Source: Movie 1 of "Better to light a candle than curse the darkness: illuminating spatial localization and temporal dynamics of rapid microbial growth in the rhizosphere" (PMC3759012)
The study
The authors put light-emitting biosensor bacteria, Pseudomonas putida KT2440 carrying plasmid pZKH2 (constitutive nptII promoter fused to luxCDABE), into non-sterile soil with living plants. Light is read as a sign that local resources and conditions support rapid bacterial growth; darkness is not informative.

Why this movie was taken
To follow the biosensor over days in a thin soil microcosm with an established tomato (Solanum lycopersicum) root system. Bacteria were sprayed evenly over the exposed soil and roots, without added carbon. Single panel, false-colour luminescence only (dark/blue low, warmer colours and white apparently higher). A cooled CCD camera took 55 min exposures; shoots were on a 12 h light/dark cycle. The related figure covers 4 days; the movie's frame interval, clock and scale are not given.

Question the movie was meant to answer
Where in the microcosm is luminescence detected, and does its distribution or brightness change over time?

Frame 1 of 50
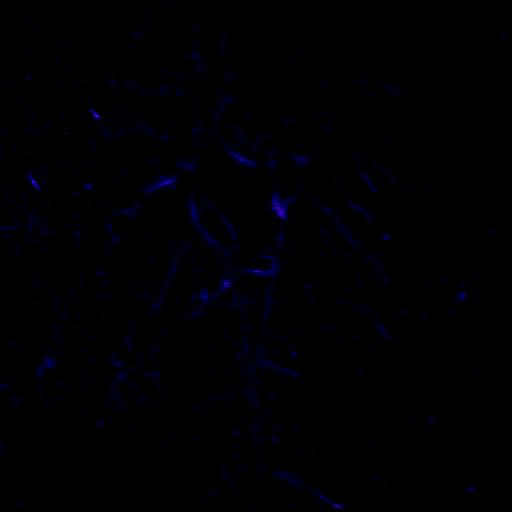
A tomato root system in a thin layer of non-sterile soil shares its surface with sprayed-on Pseudomonas putida. Roots generally leak sugars, organic acids and amino acids, especially near growing tips, emerging laterals and wounds, while most bulk soil is carbon-poor. The biosensor makes luciferase (LuxAB) and its aldehyde-regenerating enzymes (LuxCDE) constitutively, so its light depends less on gene induction than on cell number and on reducing power (FMNH2), ATP and oxygen. Light therefore marks places where cells are energised enough for rapid growth; dark places may still hold starved, oxygen-limited or slow-growing cells. The movie tests where such places arise, and whether they persist as the roots release carbon and resident microbes compete for it.

At the start, the biosensor is weakly active and already patchy. Faint light follows narrow, curved and sometimes branching segments, probably roots, with one stronger patch along such a line and scattered small spots that could be root tips or bits of decaying organic matter. Because the cells were sprayed evenly, this pattern suggests that local supply, rather than placement, sets activity, although uneven attachment or survival could contribute. Only parts of each presumed root glow, so support for growth seems to vary along its length.

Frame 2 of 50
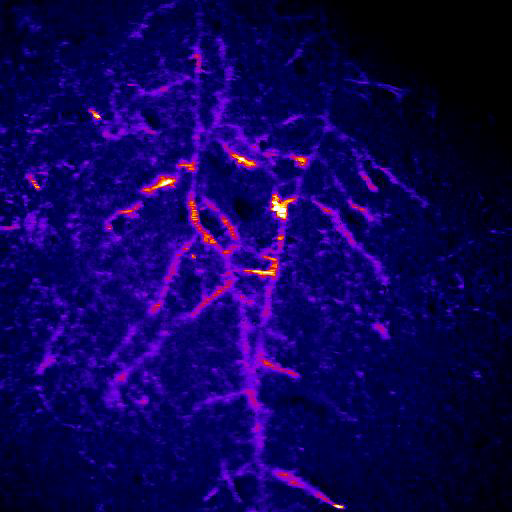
The biosensor has become active along nearly the whole exposed root system, with main axes and laterals now forming a continuous luminous network above weaker, grainy light from the soil. This corrects my earlier reading: many gaps along the roots were probably below detection, not places unable to support growth.

The strongest sites in the first frame mostly remain strongest, including the patch beside a root junction, several short lateral segments and the end of a lower lateral. Pseudomonas there probably receive more exuded carbon, perhaps at tips, emerging laterals or wounds. The soil light suggests that water and residual nutrients also support some activity away from roots.

If the frames are about an hour apart, division alone is unlikely to explain so large a rise. Cells recovering from inoculation and restoring FMNH2 and ATP would brighten faster. However, a simultaneous increase across the field could also reflect display scaling or a video fade-in, so the spatial pattern is firmer evidence than the size of the jump.

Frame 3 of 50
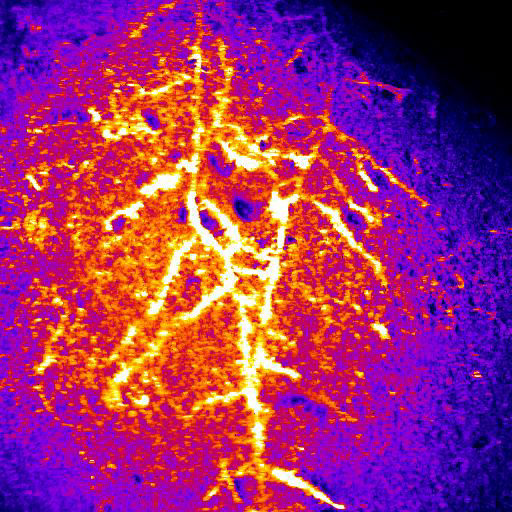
The biosensor is now strongly active through much of the soil as well as along the roots, so conditions away from root surfaces also seem to support it. *Pseudomonas* there may be using residual carbon in the inoculum or carbon freed when spraying wetted the soil. Exudates could add to this near roots, but usually diffuse only millimetres. Sharply bounded dark patches persist among the roots, perhaps stones, pores or poorly colonised spots, so the soil light is not simply glare from the roots.

The same root network brightens in place, with no clear root extension. Its brightest stretches now saturate, so their ranking and apparent widening cannot be trusted. Where roots are still below the ceiling, they rise about fivefold while the soil beside them rises about sixfold, so soil is catching up with the roots. Soil at the centre and at the margins rises by a similar factor, so the outward dimming is a fixed pattern, perhaps uneven inoculation or light collection, rather than slower activation far from roots.

A video fade-in is unlikely because signals climb the intensity scale, and a single change of display gain would have raised roots and soil equally. Recovering metabolism, plus some division, probably explains the rise.

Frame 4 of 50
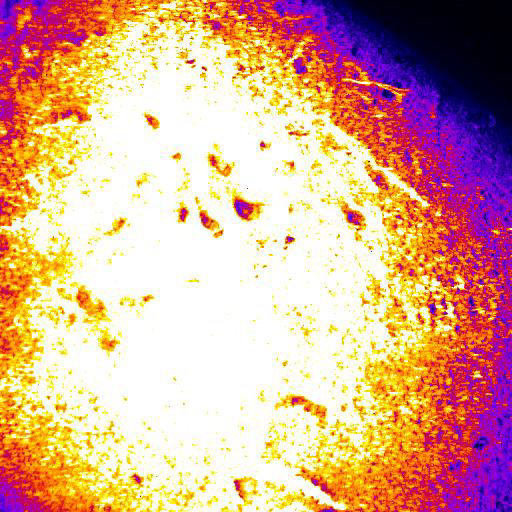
The biosensor population is still becoming more active, and soil away from the roots now supports strong light across most of the central microcosm. Outer soil also brightens, while the far dark corner stays dark, arguing against a uniform background offset, although display rescaling remains possible. *Pseudomonas* is probably combining cell division with recovery of ATP and FMNH2, using residual labile carbon. Oxygen evidently remains sufficient for luciferase at many of these sites, and resident competitors or grazers have not visibly suppressed the overall rise.

The central root network has disappeared into saturated soil signal; its cells have not necessarily dimmed or lost their advantage. At the less saturated margin, several roots still outshine adjacent soil, so preferential activity along roots persists there. Many of the same dark patches remain, though with smaller dark cores. They may be poorly colonised pores or stones, with some of their edge brightening coming from light scattered by neighbouring soil.

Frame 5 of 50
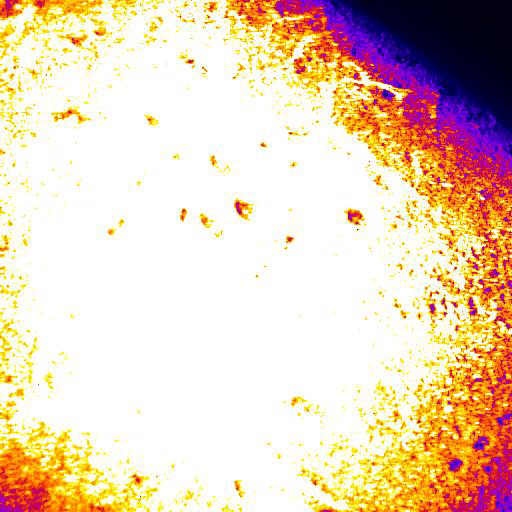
The biosensor population keeps becoming more active, and soil toward the margins is catching up with soil that saturated earlier. The soil light still climbs without visible decline, so usable carbon and oxygen have not yet visibly run out. The bright zone's expansion need not mean that *Pseudomonas* is migrating: cells were sprayed throughout, and successive areas are probably reaching the display ceiling as they grow and restore their energy supply.

The rise is uneven. Soil at the upper left has nearly saturated, while the lower-left corner, similarly dim before, has gained much less. Uniform display rescaling would not readily produce this, which strengthens the case for real, local differences in moisture, carbon or cell density.

The short branched root near the dark corner still outshines its adjacent soil, so a root advantage remains detectable there. The longer root farther in now merges with bright soil along its inner side, hiding any such contrast. Dark patches persist but shrink further, probably partly through scattered light.

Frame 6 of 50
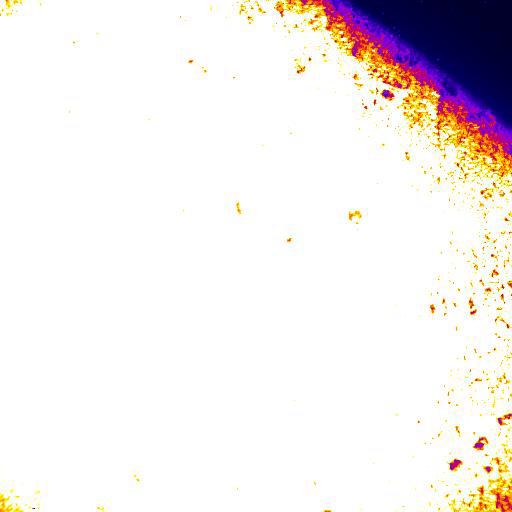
The biosensor population is still gaining activity, and nearly all visible soil now exceeds the display ceiling, including most areas that lagged before. The lower-left corner has caught up sharply, so its lag in the last note was probably a delay rather than a lasting lack of carbon or water. *Pseudomonas* at the margins is probably still dividing and fully energised, without visible exhaustion of carbon or oxygen. Saturation would hide any decline that stayed above the ceiling.

The short branched root now merges with its inner soil and stands out only against dimmer soil on its outer side and near its end. Soil activity has masked the root advantage, not necessarily removed it.

Several dark patches keep their positions, and those at the lower right retain dark cores, consistent with stones or pores. The far corner has lifted slightly and evenly behind an almost fixed edge. It may therefore lie outside the soil or be shaded, with scattered light or an offset, which weakens my earlier use of it as a control.

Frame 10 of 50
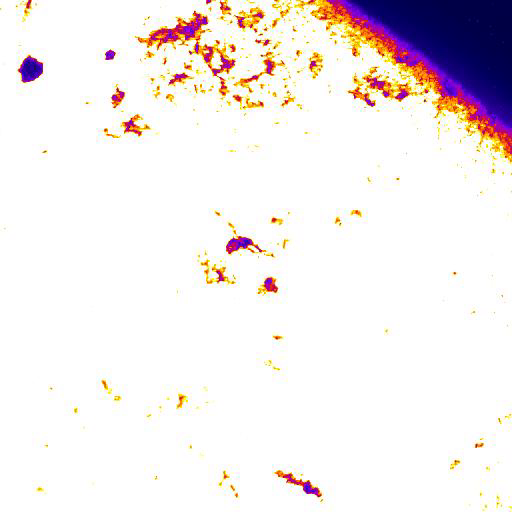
The biosensor population reaches its peak and begins to fail, patch by patch. *Pseudomonas* along the right margin climbs to the display ceiling by frame 9, yet interior sites are already losing light: an elongated streak at the lower edge by frame 8, a rounded patch at the upper left that drops from the ceiling to near the bottom of the scale in the next step, and irregular clusters near the upper edge and in the centre by frame 10. Losses while other soil is still filling in cannot come from uniform display rescaling.

The dark far corner, probably lit by light scattered from the whole microcosm, roughly quadruples up to frame 9 and then halves by frame 10. Much saturated soil may therefore be dimming already, hidden above the ceiling.

Where dense *Pseudomonas* respires fastest, it could exhaust local oxygen, especially in wet pores, and luciferase would dim even in living cells. Spent carbon, grazing, phage or competing microbes could also act locally, while drying or cracking might explain the sharp edges and streak. The rounded patch appears at full size in one step and does not then widen, which suits a local physical change, such as a gas-filled void, better than a spreading biological front. Light alone cannot separate lost activity from death.

The lower-right dark patches I likened to stones or pores have largely filled in, so late-activating soil, perhaps with scattered light, now fits better. Most soil remains saturated, hiding any root pattern.

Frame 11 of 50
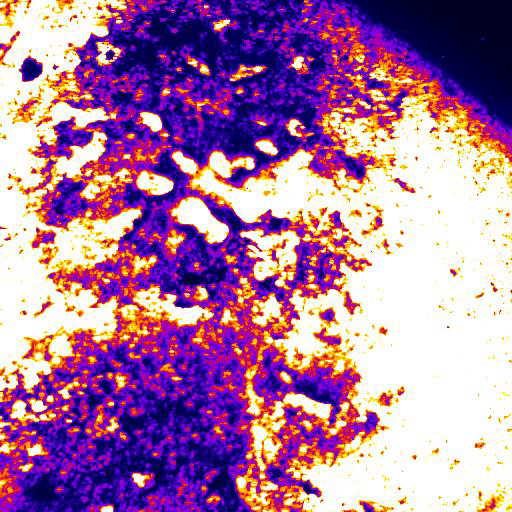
The biosensor's activity has visibly collapsed across much of the soil in one frame step. The upper interior and lower left fall from above the display ceiling to low luminescence, many places near the bottom of the scale, while soil along the right stays saturated. Scattered light in the far corner had already halved one step earlier and now halves again, so the decline probably began above the ceiling, although the final fall is steep. Oxygen shortage is a good candidate: bacterial luciferase needs molecular oxygen and FMNH2 [PMC3279237], and dense *Pseudomonas* can consume oxygen faster than it diffuses through wet soil, cutting the light without cell death. Spent carbon lowering ATP and FMNH2 could contribute.

The dark clusters near the upper edge now lie within a continuous dim zone, but the rounded patch at the upper left has barely changed size, so collapse is not simply spreading from every earlier patch. The late-activating lower left has dimmed too, so order of activation alone does not set order of loss.

Smooth-edged islands near the centre remain saturated beside darkened soil, perhaps around trapped air or wetter, carbon-richer spots. A narrow luminous strand lower down could be a root still feeding its bacteria.

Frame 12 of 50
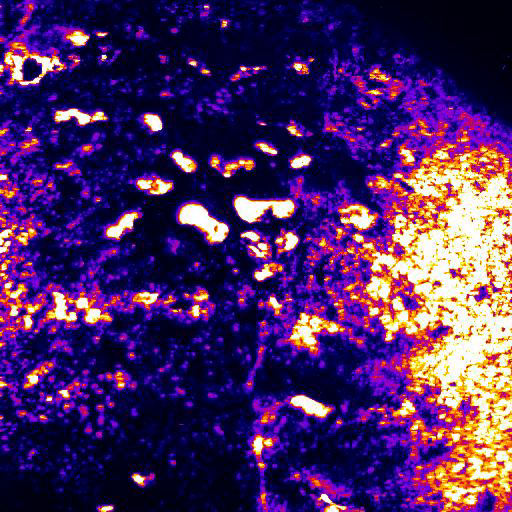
The biosensor's loss of activity now reaches nearly all the microcosm, and only the right side still holds broad strong light. That side is also losing ground, its saturated zone breaking into grains as it retreats toward the margin. It was among the last soil to reach the ceiling and is now the last to fall. Across the field, soil that activated later tends to fail later, with the lower left an exception, as expected if each locality exhausts its own oxygen or usable carbon.

Smooth-edged islands around the centre remain above the ceiling, and more emerge as the soil around them darkens. Several of the largest occupy patches that stayed dark while the soil first brightened, so sites slow to activate are also slow to fade; others sit on early root hotspots. Sparse colonisation could have delayed depletion, or *Pseudomonas* beside trapped air might still receive oxygen. Decaying organic fragments could instead sustain some sites through carbon. The rounded dark patch at the upper left keeps a saturated rim, which would suit supply at the edge of a void. None of these sources is visible directly.

The narrow strand lower down dims to a thin, beaded line, still above its surroundings. If it is a root, exudates sustain activity there only patchily and do not prevent the decline.

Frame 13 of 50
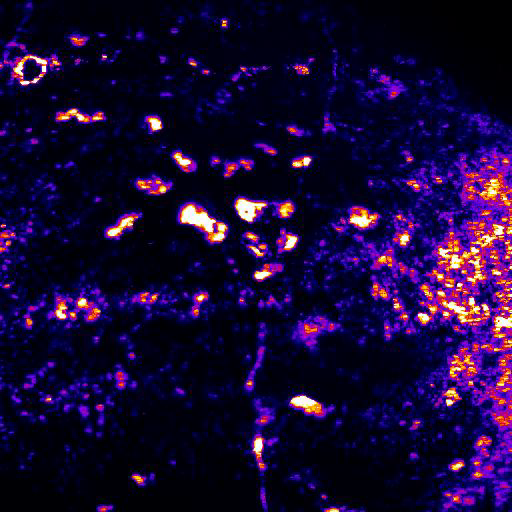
The biosensor's last broad active zone is now failing: soil along the right falls from a saturated sheet to separate grains, dimmest at its inner and lower edges. Almost no darkened soil regains light. If oxygen shortage alone had silenced these cells, falling respiration might let oxygen diffuse back and restore some glow, so exhausted labile carbon now looks somewhat more likely, though resident microbes could keep oxygen low.

The islands also dim, so they were delayed rather than exempt. They shrink in place, often from one end, and the joined central pair separates. At the upper left, activity contracts to a thin ring around the dark core, as expected if *Pseudomonas* is supplied at that boundary, perhaps by oxygen from a void.

The lower strand's upper stretch holds its light while nearby soil darkens, and a faint second strand emerges near the upper right. Both are probably roots, with continuing exudation sustaining patchy activity that soil light had hidden.

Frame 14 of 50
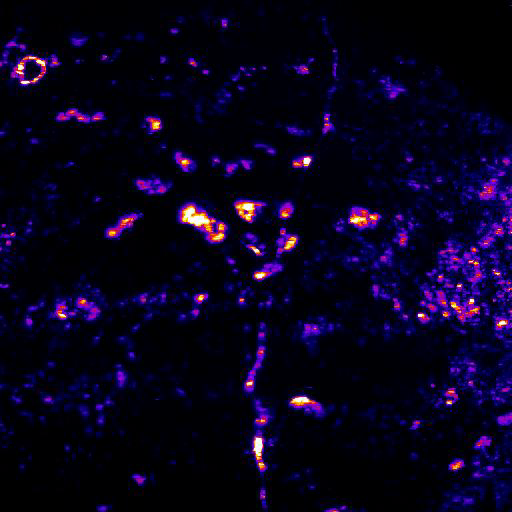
Activity is shifting from soil to probable roots. *Pseudomonas* along the lower strand gains light in several beads, most strongly in an intense segment low on the strand, although its last stretch still dims. The upper-right strand holds its faint light, with one bead at its lower end brightening, while the soil beside it falls to about a third. Over the same step, soil along the right falls from dense bright grains to sparse ones, and most islands and the upper-left ring dim in place. Opposite changes rule out a simple display shift or uniform loss of reporter function.

Local exudation is the likeliest reason: roots renew carbon, whereas soil had only a finite labile pool. Oxygen returning as soil respiration falls could also help rekindle cells at roots; shoot photosynthesis might raise exudation, but no light-cycle timing is available. I earlier described the lower strand as merely declining more slowly, but parts of it are now recovering.

A few small spots between the two strands hint that they belong to one root axis, though the gap is mostly unlit.

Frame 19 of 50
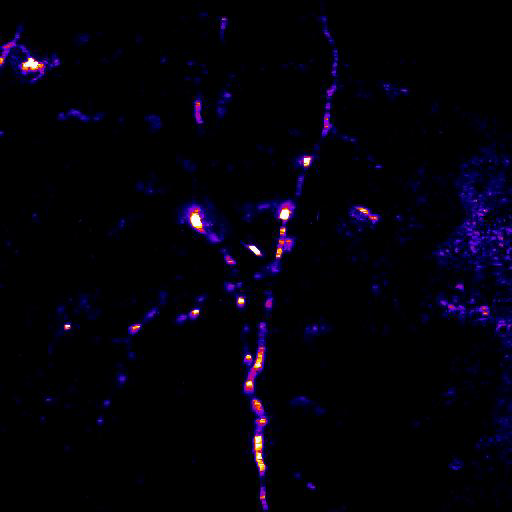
Activity is now concentrated on the root system. Over the first two frame steps, light from the islands and the right-hand soil drops quickly. *Pseudomonas* on roots then steadily regains activity: the gap in the main axis fills with beads, supporting a single root, and branching lines of spots appear to its left, probably laterals. Renewed exudation, probably uneven along each root, best explains this.

Some islands seem to have hidden root sites, so trapped air alone is a weaker explanation than I suggested. The largest shrinks to an intense spot above a beaded line leading toward the axis, and the one to the right narrows to an oblique streak.

At the upper left, light spreads from the ring's upper edge into its dark core. At least some cells there probably remained viable and regained oxygen or carbon, perhaps from the adjoining root-like strand; the core was not simply a void. The right margin also rebounds slightly after its low, mainly in fine grains and a short line, so some soil activity is recoverable.

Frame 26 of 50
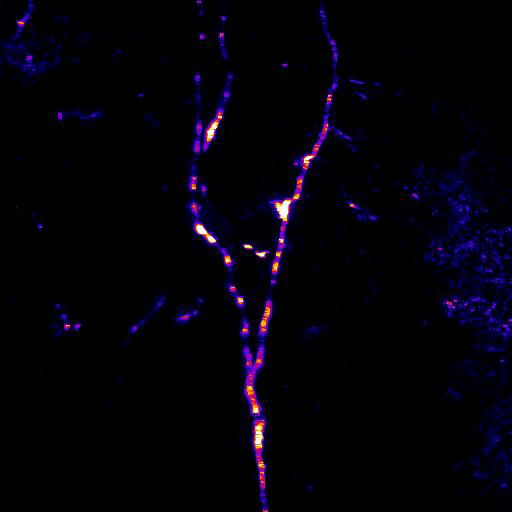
Biosensor activity is consolidating along roots. *Pseudomonas* on the left beaded line now glows almost continuously to where it meets the main axis, so this is a second major axis rather than the minor lateral I proposed. Two strands farther up also light in sequence and converge, and one develops an intense segment near its lower end. Exudates are probably now supporting enough growth or renewed metabolism to close the gaps between beads. The two axes retrace the luminous root network of the first bloom almost exactly, so the spreading light is reactivation along existing roots, not root growth, and it need not involve bacterial migration.

Individual hotspots are less stable than the network. On the left axis, peak activity passes from the former island to the stretch just below, whereas the main-axis side-branch site, the strongest spot in the first frame, stays intense throughout. The upper-left patch fades after its brief recovery, and several lower-left spots dim, so rekindling is not always sustained. Local carbon depletion, competition or grazing could shift activity this way. Grainy soil at the right persists weakly, so activity is not exclusively at roots.

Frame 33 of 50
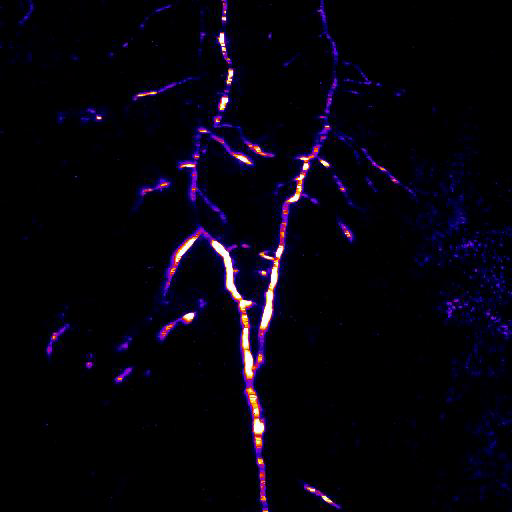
The root-fed population is intensifying and spreading onto branches as local peaks shift, with the light from the root zone about doubling. *Pseudomonas* on the left axis turns from separate beads into a nearly continuous saturated stretch, and the lower half of the right axis does likewise, so carbon supply there now appears to outpace its use; the shared axis below them gains little. Laterals appear on both axes. The largest, at the left bend, becomes visible along much of its length and then brightens. Detached segments also light and lengthen, including one at the lower right. All these lie on laterals already luminous in the first bloom, and the detached segments start partway along them, so renewed supply or revived cells on existing roots fits, and tip growth does not.

Other sites fade: the intense main-axis side-branch site is lost partway through, correcting my suggestion of stability, and the left convergence hotspot spreads upward before its lower end goes dark. Local carbon depletion, changing exudation or grazing could explain this. Because soil at the right stays weak, the gain is root-specific; a daily photosynthate pulse is possible but untimed.

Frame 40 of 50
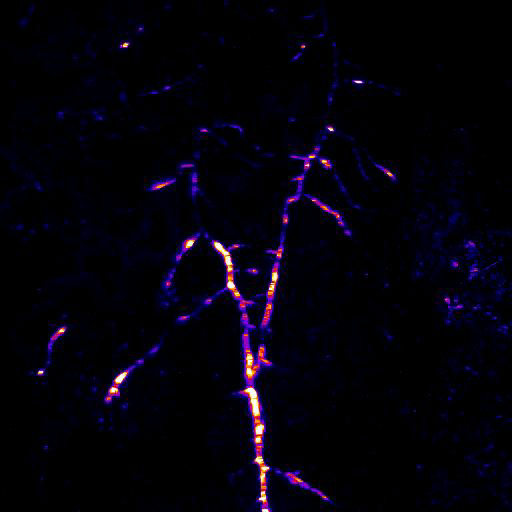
The root-fed population passes its peak: light from the root zone crests near frame 35 and has fallen by about 40% by now, as older sites fail before newer ones. *Pseudomonas* on the upper left axis collapses first. The intense lateral below it flares briefly, then dims sharply. The shared lower axis gains while this happens, peaking about two frames later, and stays strong as both converging axes above break back into dimmer beads. Carbon supply no longer outpaces its use on those upper stretches. Local depletion, reduced exudation or grazing could each cause this.

Detached segments on the lower-left, right-axis and lower-right laterals become linked to their parent axes, while one farther out at the lower left stays separate. Activity travels in opposite directions: on the lower-left lateral the lit zone shifts outward to the far end, but on the right-axis and lower-right laterals it starts far out and shifts inward. All three roots were luminous along these lengths in the first bloom, so this is existing root being used in turn, not tip growth. Exudation moving steadily toward the tips could not alone explain both directions; cells may deplete one stretch while a neighbouring stretch revives. Soil at the right remains weak, so the lost root activity has not moved there.

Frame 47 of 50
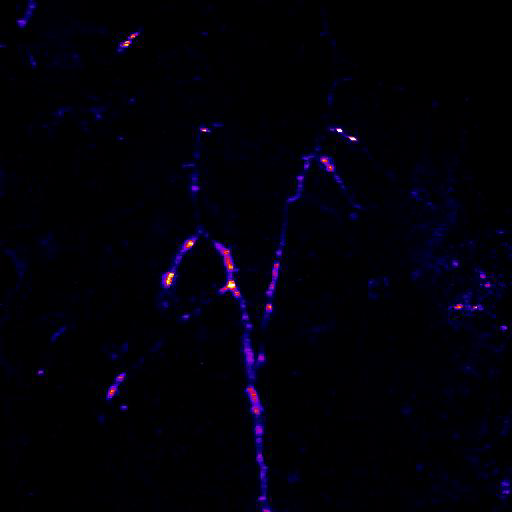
The root-fed population is now losing activity across nearly the whole network, and light from the root zone falls by about half. *Pseudomonas* on the lower axis, which was gaining earlier, falls steadily from saturation to weak beads. Both converging axes and most laterals dim too, and the upper-left short lateral, one of the brightest sites at the start, briefly flares before going dark. This gradual, widespread decline suggests a shared cause, perhaps reduced exudation, nutrient depletion or drying, although grazing, competition or plasmid loss could contribute. Exudation is often lower in the dark than in the light [PMC11788953], but without timing a shoot night phase cannot be tested.

Local support persists: the junction of the left axis with the lower-left lateral stays brightest, and a stretch partway along the curved left branch brightens early and then largely holds. The lower-left lateral's peak fades almost in place. Meanwhile, a short line in the right-hand soil and two upper-left segments gain modestly, so display rescaling alone cannot explain the loss.

Beside the upper right axis, a bright bead fades and is replaced by an intense pair just outward along a lateral, faint one frame before and now saturated. Its gradual onset on a known root suggests renewed local supply to the bacteria there.

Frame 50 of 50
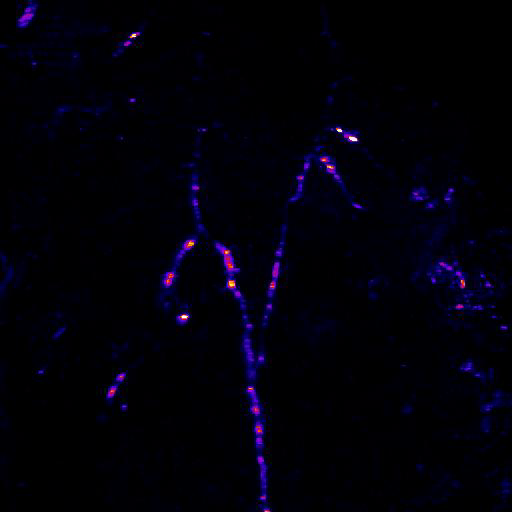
The root-fed population has nearly stopped losing activity overall and now changes site by site. *Pseudomonas* on the main axes stays weak and beaded, with mostly small losses, so the shared decline has slowed and carbon supply may roughly match use there. The junction of the left axis with the lower-left lateral dims, as does the bright stretch of the curved left branch, while a faint spot farther along the lower-left lateral rises to saturation within two frame steps. The same spot was bright during the earlier root phase, so some root sites are used repeatedly, perhaps at an emerging lateral or wound.

The intense pair beside the upper right axis persists and strengthens over the next two steps before easing slightly, so it is a sustained site of activity.

In the right-hand soil, separate foci light in succession, then a short curved line develops and brightens at its lower end, while the older line nearby weakens. At least some cells there probably stayed viable and kept working reporters through the earlier dimming. Fine roots or decaying organic matter could supply the carbon; the light cannot distinguish them. Activity thus ends as it began, patchy and mostly along roots, after the transient soil-wide bloom.

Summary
Luciferase light from *Pseudomonas putida* depends on cell number and on FMNH2, ATP and oxygen, so it marks where cells are energised. No clock is given, so times are frame numbers.

Patchy light at frame 1 became a root network at frame 2. Soil then bloomed, rising faster than the roots at first and exceeding the display ceiling nearly everywhere by frame 6, probably as cells recovered and divided on residual carbon. The bloom peaked near frame 9, by when the first interior patches had already failed; most soil followed by frames 11–12 and the right side by frames 13–14. Exhausted carbon, local oxygen shortage, or both are likely causes.

From frame 14, the root network regained activity. Beads joined into two converging axes by frame 26 and strengthened to a peak near frame 35, probably because exudation renewed the carbon. The shared lower axis peaked last (about frame 37). Light from the root zone had fallen by about 40% by frame 40 and halved again by frame 47, then levelled off, weak and patchy, with a few intense foci. The population thus seems to use a finite soil pool first, then a renewable root supply.

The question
Luminescence appears first along probable roots (frames 1–2), then through nearly all visible soil (3–9), and finally mainly along roots (14–50), with weak soil activity at the right. Both distribution and brightness change greatly, and opposite or unequal local changes (frames 3, 8–9, 14 and 47) show that display scaling alone cannot explain them.

The movie answers the where-and-when question clearly in broad outline but only partly in detail. Saturation hides root patterns and early decline around frames 4–11. Without a clock, rates and day–night effects cannot be judged. Without a plant image, roots are inferred from shape, although over nine-tenths of the bright late signal lies on the network seen at frame 2. The light does not identify the limiting resource, and darkness does not show absence or death.

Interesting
1. About half of the larger bright islands at frame 12, including the three largest, sit on patches that stayed dark while soil first brightened; several others sit on early root hotspots. The dark sites were slow to activate but held activity longest, so most were not simply stones. Sparse colonisation could have delayed local depletion, or pores could have supplied oxygen. The match is far better than chance, the cause uncertain. Oxygen imaging and local cell counts would test it.

2. Roots rekindled only after the soil collapsed. Exudation could have revived surviving cells, or falling soil respiration could have returned oxygen. The sequence is clear; the cause is moderately uncertain. Shading or removing shoots, adding carbon or oxygen after the collapse, and counting viable cells would separate these.

3. The root sites brightest at frames 1–2 mostly became intense again after the soil collapse, but at different times, with onsets from frame 14 to about frame 33. On laterals the lit zone moved outward along one root and inward along two others, all on roots already lit at frame 2, so tip growth does not explain it. Lasting hotspots may mark leaky places on the root, used in turn as local exudation, depletion, competition or grazing change. I am confident about the recurrence and the directions, not their driver. Paired root imaging, ¹³C tracing, sterile controls and a second constitutive marker would help.

